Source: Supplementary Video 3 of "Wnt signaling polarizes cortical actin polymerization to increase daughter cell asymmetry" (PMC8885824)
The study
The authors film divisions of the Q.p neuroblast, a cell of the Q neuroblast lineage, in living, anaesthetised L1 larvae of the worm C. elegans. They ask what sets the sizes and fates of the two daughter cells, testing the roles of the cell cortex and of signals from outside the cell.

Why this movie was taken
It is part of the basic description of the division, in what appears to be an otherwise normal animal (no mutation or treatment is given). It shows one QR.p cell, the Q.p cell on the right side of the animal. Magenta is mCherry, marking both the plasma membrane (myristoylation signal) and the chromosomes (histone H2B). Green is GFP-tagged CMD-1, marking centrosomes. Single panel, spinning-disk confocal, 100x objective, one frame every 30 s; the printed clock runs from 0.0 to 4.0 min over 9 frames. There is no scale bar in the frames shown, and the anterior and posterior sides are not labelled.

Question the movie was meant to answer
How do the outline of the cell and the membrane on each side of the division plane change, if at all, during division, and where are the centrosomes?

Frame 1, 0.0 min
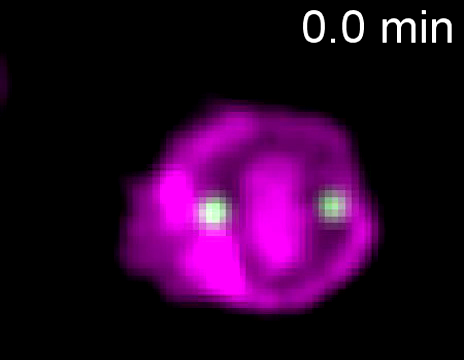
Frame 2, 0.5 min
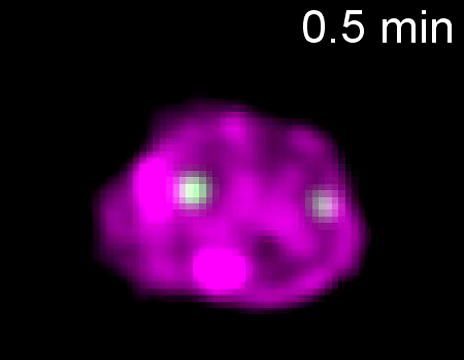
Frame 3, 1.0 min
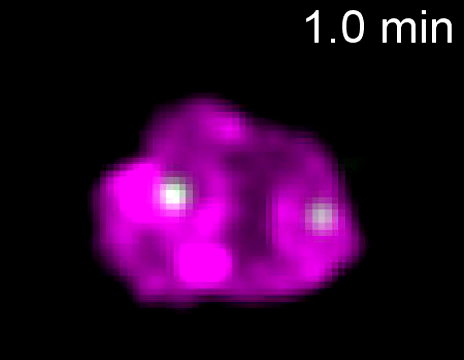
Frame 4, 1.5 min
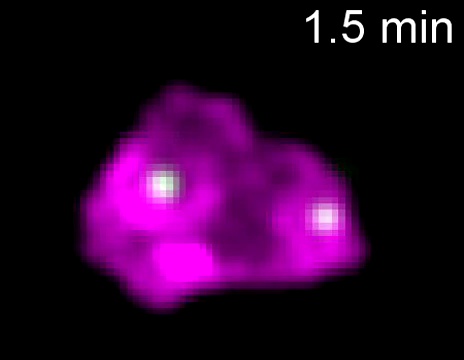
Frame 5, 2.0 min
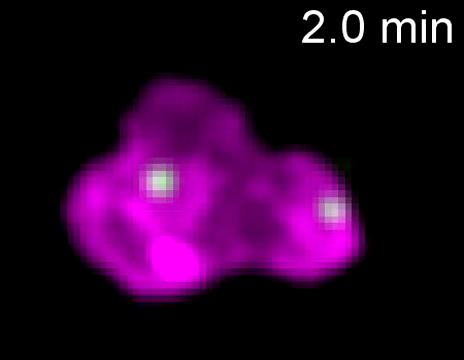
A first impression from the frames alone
Bright membrane patches sit where the cell later expands and fade during expansion. Seen: a very bright mass at the larger pole spreads at 1.0 to 1.5 min and is mostly gone by 2.0. A smaller cortical spot near the future notch side of the bulge is visible at 0.5 and 1.0 and fades by 2.0. Over this time the nearby outline grows. Inference: these may be folded membrane or vesicle stores that supply surface to the larger daughter; localized membrane stores have been described in dividing fly neuroblasts. H2B shares the mCherry label, and focus change could also remove a patch.

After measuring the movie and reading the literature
Bright membrane blobs fade; store role untested
In one dividing worm neuroblast, two bright membrane-marker patches fade while that side of the cell enlarges, but an equally bright patch beside them does not fade and another cell enlarged without any, so calling them membrane stores is untested and not needed.

The tests that would show whether membrane from these patches enters the growing surface cannot be run on this movie: the patches are clipped, the membrane label shares its colour with histone, and only a single section appears to be recorded. What follows is one cell plus five comparison movies.

A dividing Q.p neuroblast swells on its anterior side as it pinches off a small posterior daughter. In Video 3 a bright pole mass grows until 1.0 min and falls from 1821 to 234 near-saturated pixels between 1.5 and 2.0 min. A small spot near the future notch peaks at 1.0 min and is mostly gone by 1.5. These changes are real.

Their position is mixed. The pole mass reaches inward to the anterior centrosome, but its upper side lies at the same depth as ordinary cortex, as does the small spot. That keeps a surface component possible, against my first reading. Other facts weaken a store. A second, equally bright anterior mass stays through all nine frames. A patch appears in the shrinking daughter, and a top spot returns after the bulge has formed. The pole advances fastest while its mass is largest and continues when it has gone.

Across other movies the count is modest: 2 of 5 (Videos 4 and 6) have a small anterior spot that is lost from view around anaphase, so the timing partly recurs. In the matching panels, Fig. 1d and g, the spot lies inside the actin or ARX-2 crescent, so it is internal there. In Video 4 it is present from the first frame, about 28 min before anaphase. Video 7 enlarges with no anterior mass and keeps its spot in the small daughter. None of five shows a cortical patch being used up; Video 9 cannot be judged.

I favour internal membrane near the centrosome, moving, dispersing or leaving the section at anaphase, at about 55%. A red focus on the anterior centrosome from 3.0 min fits. Continuity and organelle identity are inferred. A store stays at about 12%; moving folds or loss of focus alone are about as likely.

The paper prints the masses in Fig. 1b without comment in anything I read. Its QR.p area changes little and its cortical membrane label is even between the two sides. The nearest opened work, on fly neuroblasts, shows surface protrusions vanishing on the expanding side and finds no support for them as a functional reservoir. What remains new is descriptive and of low interest.

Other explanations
1. Membrane store (folds or vesicles) used by the expanding anterior, about 12%. FOR: part of the mass and the top spot are at cortical depth; they fade during expansion; 2 of 5 other movies lose an anterior spot at about that time. AGAINST: 1 of 5 expands without one; an equal anterior mass persists and the pole mass is largest during the fastest pole advance; growth continues after it has gone; total cross-section of QR.p changes little (Supp. Fig. S1a); cortical membrane anterior/posterior ratio is near 1 in n = 10 cytokinetic cells (Fig. 1f), although that stage may be after the fade.
2. Surface folds or the edge of the anterior flap seen overlapping, moving or flattening without supplying membrane, about 15% for the pole mass, and the leading reading for the small top spot. FOR: cortical depth, dim flap outside the mass in frame 1.
3. The mass alone leaving the section, about 15% as sole cause. Methods state no z-stack. Whole-cell refocus is unlikely: between 1.5 and 2.0 min the lower mass goes 1739 to 1568 and centrosome green 237 to 220 while the pole mass goes 1821 to 234.
4. Chromatin, under 5%: the metaphase plate is separate, on the other side of the centrosome; it may add to the merged area at 1.0-1.5 min.
5. Bleaching or display scaling cannot remove one of two equal masses.

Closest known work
Nearest opened: PMC10331462 (passages): fly neuroblast apical Arp2/3-dependent membrane protrusions, and a PH-marker signal that rises to metaphase and drops at anaphase as the apex expands; protrusions start to go about 1 min after anaphase onset. Authors say the data do not point to protrusions as a functionally important reservoir. Same: bright membrane on the expanding side, timing, Arp2/3. Differs: surface structures, marker that excludes internal membrane, replicated.
PMC8174105 (passages): fly membrane domains gather apically, disperse in anaphase. Differs: actin-driven surface flow, multiple markers.
PMC11245309 (passages): same reporter, Q.a cell; V-ATPase co-localising with ER enriched in the surviving daughter. Differs: cell, marker, no fade.
Abstracts only: PMC12663461, PMC6381095, PMC7156592 (Dictyostelium divides without unfolding surface reservoirs). A 2023 fly paper on a consumed membrane reservoir is recalled, not found by its title: lead only.
Left as new: only the description of uncommented mCherry bodies in Q.p, one large mass in one cell.

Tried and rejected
My own first claim that the patches are clearly not cortical: withdrawn after radial profiles showed cortical depth for the top spot and the upper side of the pole mass. Patch signal against surface growth: impossible, clipped and sharing the channel with H2B. Whole-cell mCherry sum roughly flat, 6.45-6.78 M, uninformative. Automatic spot finding in Videos 4, 6, 7 caught printed labels and chromatin; in Video 6 a green-low filter recovered the visible anterior spot in frames 44-49, while Videos 4 and 7 were judged mainly by eye. Whole-cell focus change and bleaching rejected as sole causes.

